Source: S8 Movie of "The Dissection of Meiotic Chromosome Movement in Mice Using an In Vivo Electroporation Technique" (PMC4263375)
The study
The authors electroporate DNA into the testes of live mice so that spermatocytes make fluorescent proteins, then film the cells about 24 hr later to study how telomeres, chromosomes and the nucleus behave in the sub-stages of meiotic prophase I.

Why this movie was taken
It is the short-interval recording of a cell the authors assign to bouquet stage, used to track single telomeres. It shows one wild-type spermatocyte nucleus from a 14 dpp (days post-partum) mouse, with no drug treatment, in medium at 33°C on a dish coated to hold cells still. Green is GFP-TRF1 (telomeres, as spots) together with GFP-SCP3 (chromosome axes); both carry GFP, so they share one colour. Blue is Hoechst 33342 (DNA; its most intense regions are pericentromeric heterochromatin). Single panel. Stacks of 7-12 optical sections 1 µm apart were taken every 7 s for 4 min; whether the frames are projections is not stated. No clock or scale bar is printed.

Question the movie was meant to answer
How do the telomeres, and the nucleus as a whole, behave over time at this stage?

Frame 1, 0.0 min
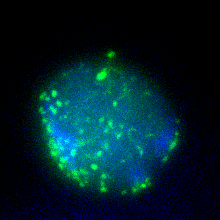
This is a mouse spermatocyte nucleus in early meiotic prophase I, when homologous chromosomes must find each other and begin to synapse. In other work on mouse, telomeres are anchored to the inner nuclear membrane, where SUN1 and KASH5 bridge the envelope and couple them to dynein on cytoplasmic microtubules. Chromosome ends can thus be pulled along the envelope, and at bouquet stage they gather in one region, which probably helps homologs meet. Mouse chromosomes are telocentric, so one end of each lies beside pericentromeric heterochromatin. The recording will test whether telomeres move individually, as a cluster, or along with the whole nucleus.

At the start, telomeres are unevenly distributed: many GFP-TRF1 spots crowd one side of the nuclear edge, against the largest Hoechst-dense heterochromatin mass, as the bouquet assignment predicts. The gathering is incomplete, since two smaller heterochromatin masses across the nucleus also have telomere spots on their outer, envelope-facing sides. Spots over the middle may lie on the upper or lower envelope; one view cannot settle their depth. SCP3 axes show only as faint short threads in a nuclear haze, and because both proteins carry GFP, some larger spots could include SCP3. Movement cannot be judged yet.

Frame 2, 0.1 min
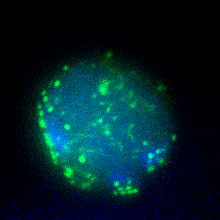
The nucleus turns as a unit within a single 7 s interval. The three heterochromatin masses shift in the same sense around the nuclear centre: the two smaller ones sweep roughly 15–20° along the rim, keeping about the same spacing, while the large one moves less. Each carries telomeres with it, and the nuclear outline barely moves, so simple drift is a poor explanation. Dynein pulling through telomere-SUN1/KASH5 links could generate this torque, but whole-cell rolling would look similar because the cytoplasm is unlabelled.

Rotation does not explain everything. One small mass, previously capped by TRF1 spots along its outer rim, now has spots directly over it, and the other's telomeres form a more crowded group. Some telomeres have therefore probably slid along the envelope, or the nucleus has tilted so that its surface is seen at a different angle. Several central spots cannot be matched confidently across this gap. The main telomere crowd persists, so the bouquet-like asymmetry survives the turn.

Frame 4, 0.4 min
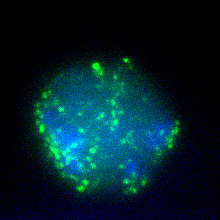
The nucleus turns back, reversing the opening turn, but piece by piece, which weakens the earlier description of rotation as a unit. The smaller heterochromatin mass on the nuclear flank sweeps back about 15° in the first 7 s while its neighbour barely moves. The neighbour then swings back by a similar amount, so the gap between them opens and closes again, and both end close to where they started. A reversal this fast argues against one steady torque. Probably each telomere-capped chromosome group is pulled in its own bursts by dynein, and the chromatin may also spring back when a pull ends.

Telomeres do not all follow. On the upper envelope, a TRF1 spot, if correctly matched, shifts about 10° against the chromatin, which rigid in-plane rotation cannot produce. A large bright cluster first moves inward by about 15% of the nuclear diameter, then cannot be matched securely. Independent sliding or out-of-plane tumbling could explain both. Tumbling may also explain why the large mass broadens into several lobes with telomere spots across it. The nucleus looks more angular where a telomere cap sits, possibly because the envelope is pulled there. The main crowd persists.

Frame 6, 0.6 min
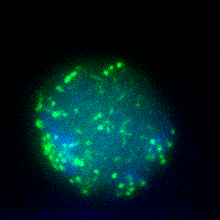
Telomere groups on different parts of the envelope move in opposite senses around the nucleus, so the chromosomes are not simply carried by one turning body. Opposite the two small heterochromatin masses, a bright TRF1 cluster, if matched correctly, slides about 25° along the rim in 14 s. It blurs midway, then reappears as an elongated pair with a separate spot nearby, so it probably held several telomeres. Meanwhile, the flank mass and its telomeres move about 10° the other way. The lower small mass turns with it by a similar amount, although its own rim telomeres make little net progress.

The cluster and the flank telomeres both head toward the main crowd, which would suit bouquet gathering, but two intervals cannot establish convergence. Because the outline shifts only slightly, separate dynein-driven pulls explain these opposed movements better than drift or in-plane rotation.

The crowd spreads over the large mass, then lies mostly along its rim again. That reversal suggests rocking or a change in the optical section, rather than bouquet assembly or dispersal.

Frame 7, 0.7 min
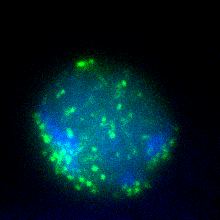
The bouquet side of the nucleus now moves as a coordinated group, while the chromosomes on the far side stay nearly put. Rim telomeres beside the large heterochromatin mass slide about 10–15° toward the lower of the two small masses. Several TRF1 spots inward from the crowd and near the centre shift broadly the same way, by roughly 5–10% of the nuclear diameter in 7 s. Both small masses hardly move, so the telomere-free gap between crowd and small mass narrows.

In-plane rotation would leave the central spots almost still, so the nucleus is probably turning about a tilted axis, or one telomere-rich region of the envelope is being pulled as a unit, plausibly by dynein. This weakens the earlier suggestion of telomeres converging on the crowd, because the crowd is itself mobile.

Opposite the small masses, the elongated TRF1 pair and its neighbours rearrange too much to trace: the bright cluster now on the rim could have come from either side.

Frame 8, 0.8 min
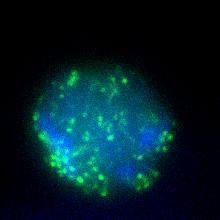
Telomere groups around the rim now move in a common sense, the one the bouquet side took in the last interval, but their chromatin does not keep pace. The telomeres of the lower small heterochromatin mass slide about 10–15° toward the flank mass, whose own telomeres shift a similar way. Opposite them, the bright TRF1 pair, if correctly matched, slides about 15° toward the large mass and slightly inward.

Several central spots, one near the opposite rim and the large mass barely shift, so this is not rigid turning. The lower mass instead moves inward and separates from its telomeres, as if telomeres pulled along the envelope lead and heavier pericentromeric chromatin lags. Tilting could also separate them in this view.

Short SCP3 axes become clearer, one running inward from the crowd. They probably came into view rather than newly assembled in 7 s. The bouquet asymmetry persists.

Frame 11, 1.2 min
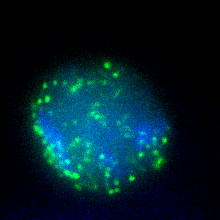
Neighbouring chromosome groups now go separate ways, which again argues against a rigidly turning nucleus. The lower small heterochromatin mass moves toward the bouquet side and well inward, by roughly 15% of the nuclear diameter in 21 s, while the flank mass nearly holds its place, so the gap between them widens. The lower mass's compact telomere cap loosens into separate TRF1 spots along the rim, and flank rim telomeres slide roughly 10–15° toward the lower mass, reversing their last shift. Beyond the large mass, two TRF1 spots barely move over the final 14 s, so pauses accompany the bursts; probably each dynein attachment pulls intermittently.

The earlier idea that the lower mass trails its telomeres weakens, because it moves away from the direction they had taken.

The crowd spreads over the large mass, then returns to its rim, which again suggests rocking. A thin strand, probably an SCP3 axis, now runs from the lower mass toward rim telomeres. The bouquet asymmetry persists.

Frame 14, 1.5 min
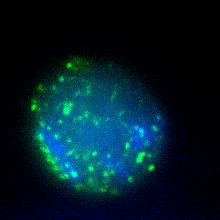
Telomeres travel much farther than the chromatin they serve, and much of that motion goes back and forth. In the last 14 s the telomere pattern around the rim swings about 10° one way and then a similar amount back. The bouquet-side and bottom telomeres share the return, while the chromatin turns by only about 2° and then 6°. Over the whole interval the three heterochromatin masses make only small net shifts, the lower one moving inward and then back toward the rim. Such swings suggest that telomeres on a large part of the envelope can be pulled together and released, though a tilting nucleus would also move them together.

At the flank mass, outer TRF1 spots leave the rim and, by the end, a bright compact group lies between the two small masses. The nuclear corner there becomes less angular, consistent with a relaxing outward pull on the envelope, although tilting could look similar.

The bright elongated cluster cannot be followed securely: similar clusters alternate between a rim-side and a more central position at successive 7 s steps. Rocking or changing depth could explain this, as could fast sliding too coarsely sampled to trace. The crowd again broadens, then settles along its rim, so the bouquet persists despite the agitation.

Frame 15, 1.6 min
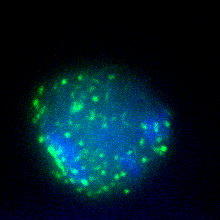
The contents of the nucleus now shift together, unlike the piecemeal movements before. All three heterochromatin masses, most central TRF1 spots and the faint SCP3 axes move toward the flank-mass side, typically by 6–7% of the nuclear diameter in 7 s, with a slight turn. Shared movement of telomeres and chromatin means these spots need not have slid along the envelope. The nuclear outline moves the same way, but only about half as far. Cell drift or cytoskeletal pushing on the nucleus could therefore supply part of the shift, and a roll or tilt probably supplies the rest.

The shift is also uneven at the edge: rim telomeres above the crowd barely move, while the opposite flank advances outward. The crowd condenses into a nearly straight line along a flattened edge, and telomeres at the top of the nucleus come to lie slightly further in. Beside the flank mass, a bright TRF1 group, probably the compact one seen before, now occupies an outward corner. Local pulling through telomere attachments could shape that corner, although compression or tilt could contribute. The bouquet asymmetry survives.

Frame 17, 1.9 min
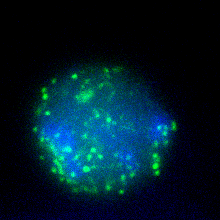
The nucleus returns to piecemeal movement: the whole-nucleus shift does not continue, and telomeres again outrun their chromatin. The bright TRF1 group beside the flank mass slides about 15–20° along the rim in 14 s, spreading out midway before lining up in a row between the two small heterochromatin masses. In the second 7 s the large mass, the crowd and the bottom rim telomeres turn the same way by roughly 6–10°, but the flank mass moves only about 4° and the lower mass stays. Turning can therefore explain only part of the group's slide, and an added dynein-driven pull on these telomeres is likely. Telomeres near the lower mass shift slightly the opposite way, narrowing that gap.

The nuclear corner does not travel with the group. The flank side now points outward at another TRF1 spot capping the flank mass, which weakens the earlier idea that the bright group shaped that corner.

On the bouquet side, the crowd's straight line loosens into separate spots. The large central cluster moves toward the upper rim and turns diffuse, possibly changing depth. The bouquet asymmetry persists.

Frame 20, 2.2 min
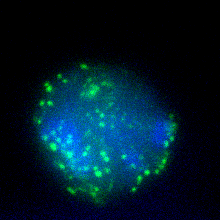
Telomere movement comes in two bursts, in different places and with opposite senses around the nucleus. In the first 7 s, several rim telomeres above the bouquet side slide roughly 10° away from the crowd, then hold their new places. Near the centre, one TRF1 spot drifts about 10% of the nuclear diameter toward the upper rim over 14 s while its neighbour hardly moves, before both become hard to match.

In the final 7 s, the spots inward from the crowd jump by a similar distance toward the lower small mass. That mass's three rim telomeres shift together toward the flank mass, the crowd's line breaks into spots over the large mass, and spots over the flank mass give way to a rim row. A roll about a tilted axis fits this better than many separate pulls, and dynein could drive it. The indentation between the small masses rounds out, perhaps as local tension relaxes.

The large central cluster turns compact, then diffuse again, supporting changing depth. The bouquet asymmetry persists.

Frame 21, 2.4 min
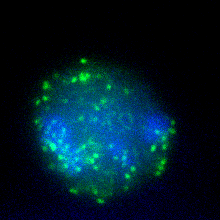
The nucleus rocks back, reversing much of the last jump. TRF1 spots inward from the crowd shift toward the bouquet side by roughly 5–10% of the nuclear diameter. The lower small heterochromatin mass and its three nearby telomeres move the same way, by up to about 10%. The central spots, if correctly matched, drift toward the upper rim. The crowd does not re-form its rim line; its telomeres stay spread over the large mass, so the roll is only partly undone.

Many rim telomeres, including those above the bouquet and the row between the two small masses, hardly move, so drift or in-plane rotation fits poorly. A tilt of the nucleus could move the surface chromosomes while leaving much of the rim in place, perhaps driven by changing dynein pulls. Telomeres near the flank mass behave differently: they separate into inner and outer spots, so some independent sliding may be superimposed.

The large diffuse cluster becomes compact near the upper rim, consistent with changing depth. The bouquet asymmetry persists, so these movements agitate the chromosomes without dispersing it.

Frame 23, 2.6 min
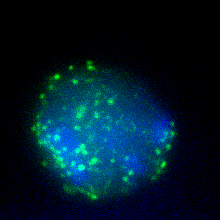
One large telomere cluster makes another long excursion, and this time it can be followed step by step: it crosses from near the upper rim toward the centre, about 25% of the nuclear diameter in 14 s, in two nearly equal steps. It is compact midway and diffuse at the end. Catching it in transit favours real travel over the earlier idea that depth change alone made it alternate between two positions, although it may also leave focus.

In the first 7 s, the central spots move with it, by roughly 10% toward the bouquet side, as in another tilt. They then drift partly back, if correctly matched, while the cluster continues. Rim telomeres above the bouquet meanwhile slide about 5–10° away from the crowd. A dynein-driven pull on the cluster, superimposed on rocking, would explain this divergence.

The large heterochromatin mass hardly moves while many crowd telomeres come to line the envelope beside it. The lower mass moves toward the flank mass with little net movement of its nearest telomeres, so chromatin and telomeres again uncouple. The bouquet asymmetry persists.

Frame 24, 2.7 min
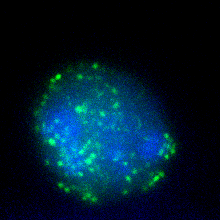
The chromatin now turns as a common body, the clearest whole-nucleus rotation since the opening. All three heterochromatin masses shift in one sense within 7 s, by roughly 15–20°: the flank mass toward the lower mass, the lower mass toward the bouquet side, and the large mass up along its rim. The outline barely changes, so drift is again a poor explanation.

Telomeres follow unevenly. The flank mass's TRF1 group and the bright rim row between the small masses slide about 8–10° the same way, central spots shift only about 4% of the nuclear diameter, and the lower mass's telomeres hardly move. Chromatin outpacing its telomeres reverses the usual relation here, so the interior may be recoiling after earlier pulls, or the nucleus may be tilting as it turns. Tilt would also explain why the crowd's rim line breaks into spots over the large mass, where the asymmetry persists.

The large cluster stays near the centre, brighter and compact: its fast excursion has paused.

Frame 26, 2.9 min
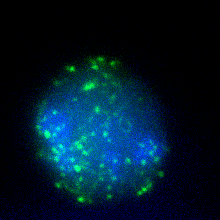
The rim telomeres now turn in the sense the chromatin took in the last interval, which weakens the earlier idea of interior recoil. In the first 7 s, telomeres beside the large heterochromatin mass, above it, beside the flank mass and in the bright rim row all slide roughly 7–14° the same way. Telomeres near the bottom hardly move, so the turn is uneven; shared dynein-driven torque is plausible, but cell rolling is not excluded.

The large TRF1 cluster goes back most of the way toward the upper rim, moving about 17% of the nuclear diameter, farther than this turn accounts for, then nearly stops. An extra pull could explain that, as could tilt.

Next, central spots, both small masses and a faint curved thread, probably an SCP3 axis, shift about 5–10% toward the bouquet side. The flank corner rounds off as its telomere cap appears over the mass, suggesting a tilt or inward movement of the envelope. The bouquet asymmetry persists.

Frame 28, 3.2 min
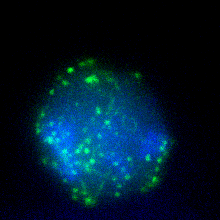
The nucleus reverses its turn. In the first 7 s, rim telomeres above the bouquet side, along the bottom and in the bright row between the small heterochromatin masses slide roughly 5–10° opposite to their previous shift. The large mass and telomeres inward from the crowd follow, while two central TRF1 spots hardly move. This fits in-plane rotation better than most earlier steps, and alternating dynein pulls could drive it, though cell rolling would look similar.

Next, the turn slows and local motion dominates. One central spot, if correctly matched, moves about 8% of the nuclear diameter toward its stationary neighbour. The large cluster also resists the turn, creeping toward the upper rim.

Telomeres over the flank mass give way to an outer cap, with more lining the envelope below, and the nuclear corner projects again. Renewed outward pulling or tilt could explain this reversible shape change. The crowd's rim line dissolves over the large mass, but the bouquet asymmetry persists.

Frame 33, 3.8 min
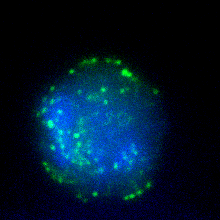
The nucleus only rocks for about 21 s, then makes its largest turn yet over the final 14 s. In the quiet phase the chromatin swings forward by about 5–8° and back again, and most telomeres hardly travel. The turn then starts at about 8°, with bouquet-side, bottom and upper-rim telomeres moving in the same sense as at 2.7 min. It grows in the last 7 s to about 15° for the chromatin and roughly 10–25° for many rim telomeres and the large TRF1 cluster. The large mass climbs along the rim, and the flank mass swings inward until it almost meets the lower mass. In-plane turning alone would not bring flank telomeres inward or carry central spots toward the upper rim, so a roll is probably included. Summed dynein pulls could drive it, though whole-cell rolling remains possible.

During the quiet phase, flank telomeres alternate between cap and over-mass patterns without net travel, and the cluster sharpens and blurs. My earlier suggestion of renewed outward pulling at that corner therefore weakens; rocking or focus is likelier. The corner rounds off in the turn, yet the bouquet asymmetry survives.

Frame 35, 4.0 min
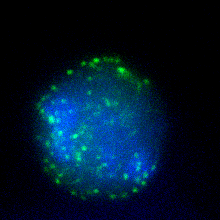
The nucleus rolls partly back from its large turn for 7 s, then turns forward again. First, the chromatin reverses by about 8°. Central TRF1 spots, if correctly matched, return about 8–9% of the nuclear diameter toward the two small heterochromatin masses, and the flank mass moves outward. A rim telomere across the nucleus slides about 10° against the last turn, while the large cluster barely moves, so a tilt is probably included.

Next, the chromatin turns about 10° in the original sense: the large mass regains the height it had reached at 3.8 min, and the crowd telomeres over it move up with it. The central spots nearly stop. The bright row below the flank mass loosens into separate spots, probably several telomeres moving semi-independently.

Over four minutes, a modest bouquet asymmetry outlasts every reversal: the half of the nucleus facing the large mass still holds nearly 60% of the telomere signal, although the crowd now lies more over the mass than along its rim. Telomeres make intermittent individual excursions superimposed on nuclear rocking, with no lasting convergence. Dynein pulling through SUN1/KASH5 could drive both, but this movie tests neither that nor whole-cell rolling.

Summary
In this early prophase I spermatocyte, telomeres probably sit on the nuclear envelope. In other mouse work, SUN1/KASH5 links them there to cytoplasmic dynein, which moves chromosome ends (PMC9242646). At 0.0 min, TRF1 spots crowd against the largest heterochromatin mass, with smaller groups capping two other masses. The nucleus then rocks rather than spins: it turns about 12–15° at 0.1 min and turns back by 0.4 min. Telomere groups slide in different senses from 0.4 to 1.5 min, and the nuclear contents shift sideways at 1.6 min. Stronger turns of about 15° come at 2.7 min and, after a lead-in at 3.6 min, at 3.8 min; the last is partly undone at 3.9 min and resumed by 4.0 min. Forward and backward steps nearly balance, so the chromatin nets only about 25° in four minutes, most of it from the last large turn. By the end the flank mass lies nearer the bottom and the large mass higher along its side. The bouquet asymmetry is modest but lasting: the half facing the large mass holds about 60% of the telomere signal at both ends of the recording. What changes is its placement, since the dense rim line at the large mass gives way to spots over its face, while more spots line the rest of the rim.

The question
Telomeres move intermittently, partly with the nucleus and partly on their own. Whole-nucleus turning is best supported at 0.1, 2.7 and 3.8 min, when the heterochromatin masses move in a common sense. Independent movement is best supported at 1.9 min, when a TRF1 group slides 15–20° while the flank mass moves only about 4°, and at 2.6 min, when a large cluster crosses about 25% of the nuclear diameter. I saw no lasting convergence into a tighter cluster. The movie answers the question partly. Many spots cannot be matched between frames, depth is unknown, and the unlabelled cytoplasm leaves nuclear rotation and whole-cell rolling indistinguishable here. In the study's pachytene recording of a centrosome marker, the centrosome keeps its place in the cell while heterochromatin changes position around it. That makes true nuclear movement more plausible, but at another stage. This movie does not test the force source.

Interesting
1. The nucleus reverses instead of rotating steadily. In the study's leptotene/zygotene movie, taken at the same 7 s interval, chromatin turns about 12° per interval almost always one way, more than a full turn in four minutes. Here the median step is about 4°, with equal numbers each way. Pulls may be more balanced at bouquet stage, or the two cells may simply differ. Pachytene spermatocytes elsewhere "wiggle" while oocytes rotate one way for long periods (PMC6096571). High confidence in the difference between these two cells, low that it reflects stage. Scoring net rotation in many staged nuclei would test it.

2. Telomeres and heterochromatin uncouple: telomeres outrun chromatin at 1.3–1.9 min, while chromatin outpaces telomeres at 2.7 min. This could mean compliant pericentromeric chromatin. Moderate confidence, because tilt could mimic it. Tracking TRF1 and a centromere marker in 3D would test it.

3. One large GFP cluster alternates between compact and diffuse and travels unusually far, several times covering over 10% of the nuclear diameter in 7 s. It could be several telomeres gathered together, or an SCP3 aggregate. Low confidence, because identity rests on matching across frames. Separate colours for TRF1 and SCP3, with faster stacks, would distinguish these.

4. The rim crowd at 0.0 min is looser by 4.0 min, yet about a third of detected spots still lie at or beside the large mass. A roll that carries the crowd off the rim fits this better than early bouquet dispersal. Moderate confidence. In other work, mouse oocyte bouquets cluster and dissolve repeatedly (PMC6096571), so dispersal remains possible. Longer 3D recording with an envelope marker and the centrosome would test it, and dynein inhibition would show whether the spreading needs motor force.

